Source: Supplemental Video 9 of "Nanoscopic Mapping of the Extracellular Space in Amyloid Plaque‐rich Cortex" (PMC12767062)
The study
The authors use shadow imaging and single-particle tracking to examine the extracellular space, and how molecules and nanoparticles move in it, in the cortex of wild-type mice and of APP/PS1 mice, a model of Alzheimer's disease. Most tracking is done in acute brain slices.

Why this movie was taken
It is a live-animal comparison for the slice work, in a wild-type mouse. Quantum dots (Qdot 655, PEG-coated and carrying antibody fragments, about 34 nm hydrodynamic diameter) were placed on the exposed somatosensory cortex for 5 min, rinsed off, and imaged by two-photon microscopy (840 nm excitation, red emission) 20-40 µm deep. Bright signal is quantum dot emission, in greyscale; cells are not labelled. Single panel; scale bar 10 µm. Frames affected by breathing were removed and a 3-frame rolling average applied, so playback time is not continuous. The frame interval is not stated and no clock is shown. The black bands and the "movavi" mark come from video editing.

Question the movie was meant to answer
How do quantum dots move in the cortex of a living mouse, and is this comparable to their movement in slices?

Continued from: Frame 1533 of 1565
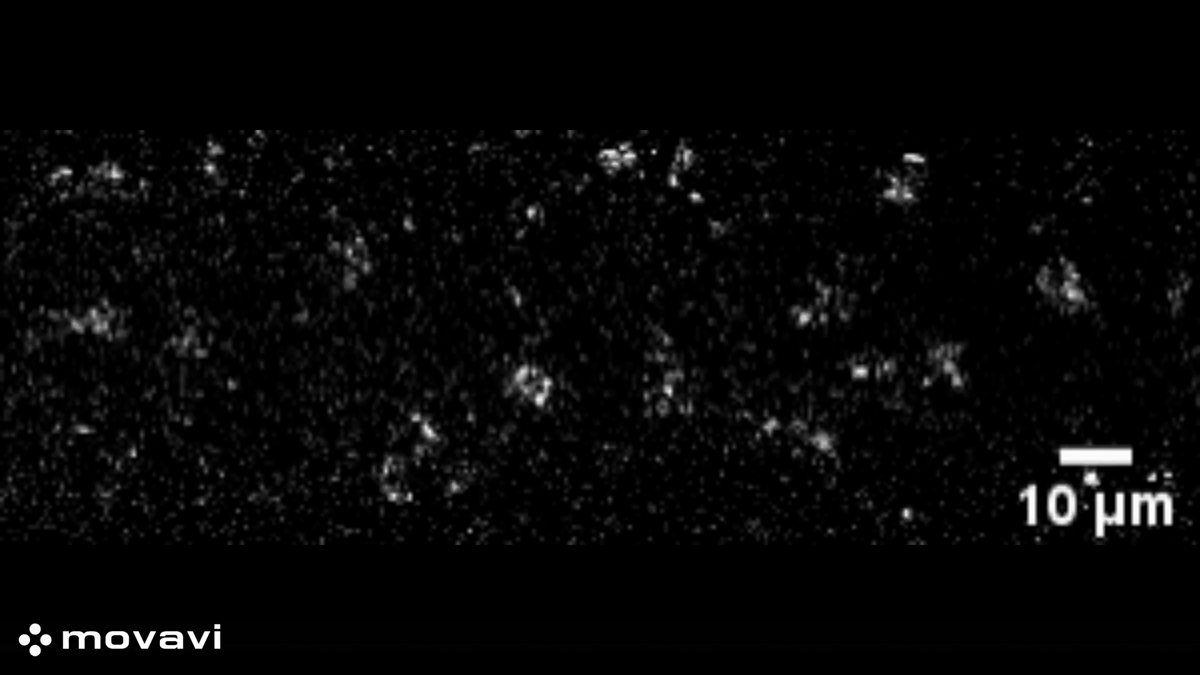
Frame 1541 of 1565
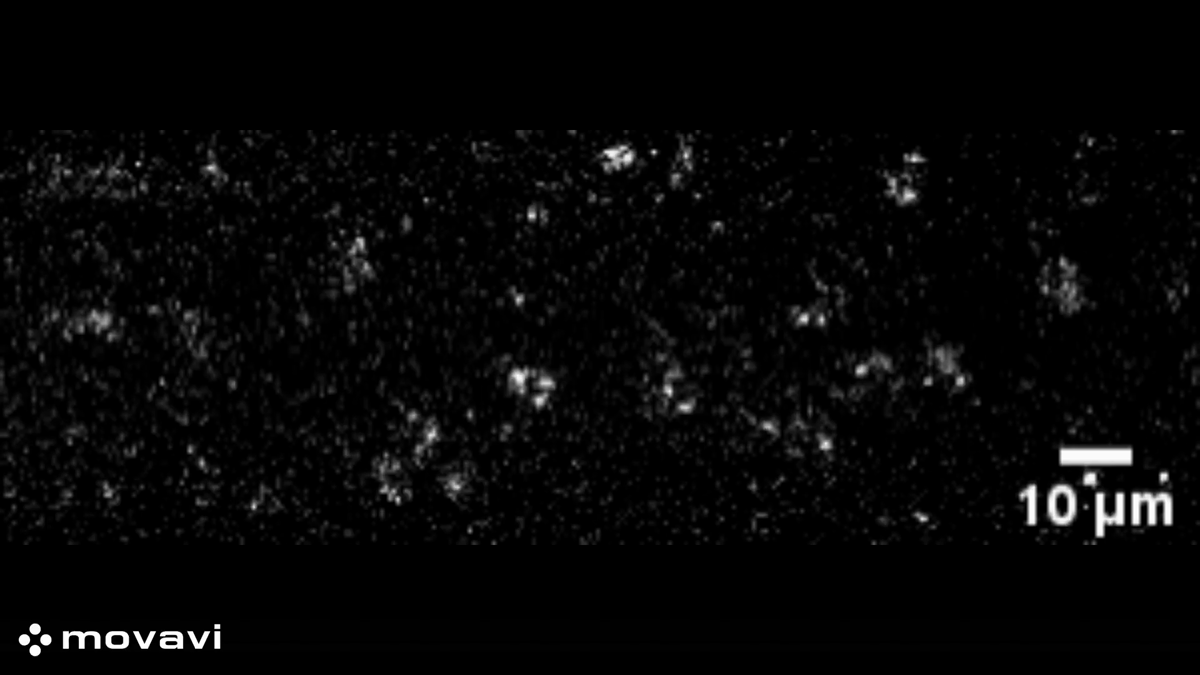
The mobile quantum dot in the lower right appears to turn back. Midway it dims and splits, because the rolling average shows its old and new positions at once, and it then appears as a short streak about 2 µm to the right of its last position, while the nearest patches stay put. This reversal of its earlier leftward drift fits diffusion through extracellular space better than steady bulk flow along a channel. Oscillating flow is not excluded. The jump coincides with a breath, so tissue displacement may have added to it, but the dot remains at the new place afterwards, which a passing displacement would not explain.

The cortex meanwhile passes through the end of that breath. The tight spot above the central patch becomes compact again, the lower cluster's right clump brightens, and the central ring breaks into separate clumps. The upper-left patches soften into haze and small spots nearby fade. The hazy group right of the central patch rearranges without spreading clearly, which favours refocusing over local release. Most dots remain held.

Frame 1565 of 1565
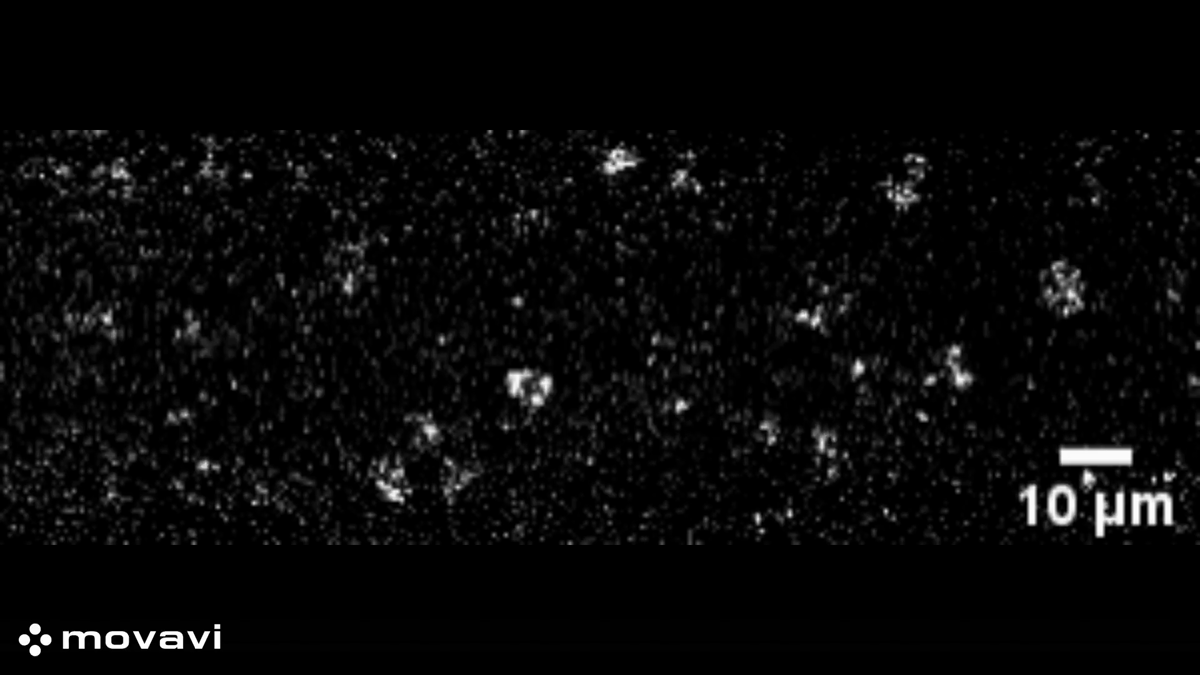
The mobile quantum dot probably keeps wandering through the extracellular space, then is lost. From its turning point it drifts about 3 µm farther right and a similar distance toward the lower edge of the field, fading there as a thin streak, so it may have left the field or the focal plane. Another faint spot, more than 20 µm to its left, is already visible before the mobile dot is lost, so it cannot be the same dot.

Most dots remain held. The hazy group right of the central patch collapses within about four frames to the compact spot near its lower edge that was there before the breath, and this spot stays put; so abrupt a change again favours refocusing over local release. The central patch closes into a ring and reopens as lobes, while the tight spot above it stays within about 1 µm.

Overall, this living cortex shows mostly confined dots, with one probable mobile dot that reversed direction and showed no sign of confinement over about 50 processed frames. Breathing recurs about every 40 frames of this file and explains the brief, field-wide changes. Without elapsed time, the movie cannot give a diffusion rate to set beside the slice work.

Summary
Quantum dots placed on the cortex apparently entered its upper layer, where they should move through narrow, fluid-filled gaps between cells. No clock is shown, so times are frame numbers.

Most visible dots stayed held. The central patch, far-right patch and lower cluster were recognisable from frame 1 to 1565. They shared a slow sideways drift of roughly 2.5 µm in all, and their gradual, one-way changes of form suggest slow drift in depth as well. What holds the dots is unknown: tight pockets, membrane or matrix binding, and uptake all fit.

Brief field-wide changes were breathing. They recur about every 40 frames, and the unprocessed recording shows a breath about every 14 acquired frames. The strongest one here, at frames 601-607, is a displaced frame that was not removed; milder ones, as near 560, 763, 870, 1030 and 1535, come from partly displaced frames. One compact spot in the lower right, visible from about frame 1402, wandered, reversed around 1540 and was lost after 1558. It was probably a mobile dot.

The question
The movie answers this partly. In this living cortex, most visible dots are confined, as the persistent patches in frames 1, 605, 921, 1341 and 1565 show, and no exchange between sites was seen. One probable mobile dot was found in every view between about frames 1402 and 1558. Its mean squared displacement grew roughly in proportion to lag, from about 6 µm² over 3 processed frames to 25 µm² over 12, or roughly 5 µm travelled per breath, with no sign of confinement. If the mouse breathed once or twice a second, which is a guess, this would be several µm²/s or more, fast for a 34 nm particle in narrow gaps. A wider fluid space, flow or a moving cell should therefore be considered, and hindered diffusion is not shown.

In the wild-type slice movie from the same paper, simple linking gave a similar mixture: of about 390 persistent spots, half stayed within about 1 µm and only seven strayed more than 3 µm. The mixture is therefore alike, but rates cannot be compared without both frame intervals. Fast dots may be missed here because of averaging and removed frames, so the mobile fraction cannot be estimated.

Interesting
First, held sites often form beaded rings or rounded patches about 5-7 µm wide that last for hundreds of frames, while compact spots stay near 1-1.5 µm. That argues against blur or defocus of single dots and favours several dots on or in cell-sized structures. Microglia take up such dots within an hour in culture [PMC3292839]. Confidence is moderate, since nothing labels cells and an unlabelled control for autofluorescence is not shown. Rapid z-stacks with labelled microglia, macrophages and vessels would test it.

Second, breaths seem to dim the field unevenly, but this follows the scan lines: frames beside a breath are often disturbed at only the top or bottom. Local flexing of the cortex is not needed. I am confident of this. Recording breathing and triggering each frame between breaths would give cleaner tracks.

Third, a mobile dot wandered near held sites, suggesting that obstruction or binding differs over micrometres. Its track is continuous, but it is only one track, so confidence is low. Fast, timestamped tracking alongside labelled extracellular space, with different particle coatings and sizes, could distinguish narrow gaps from binding.

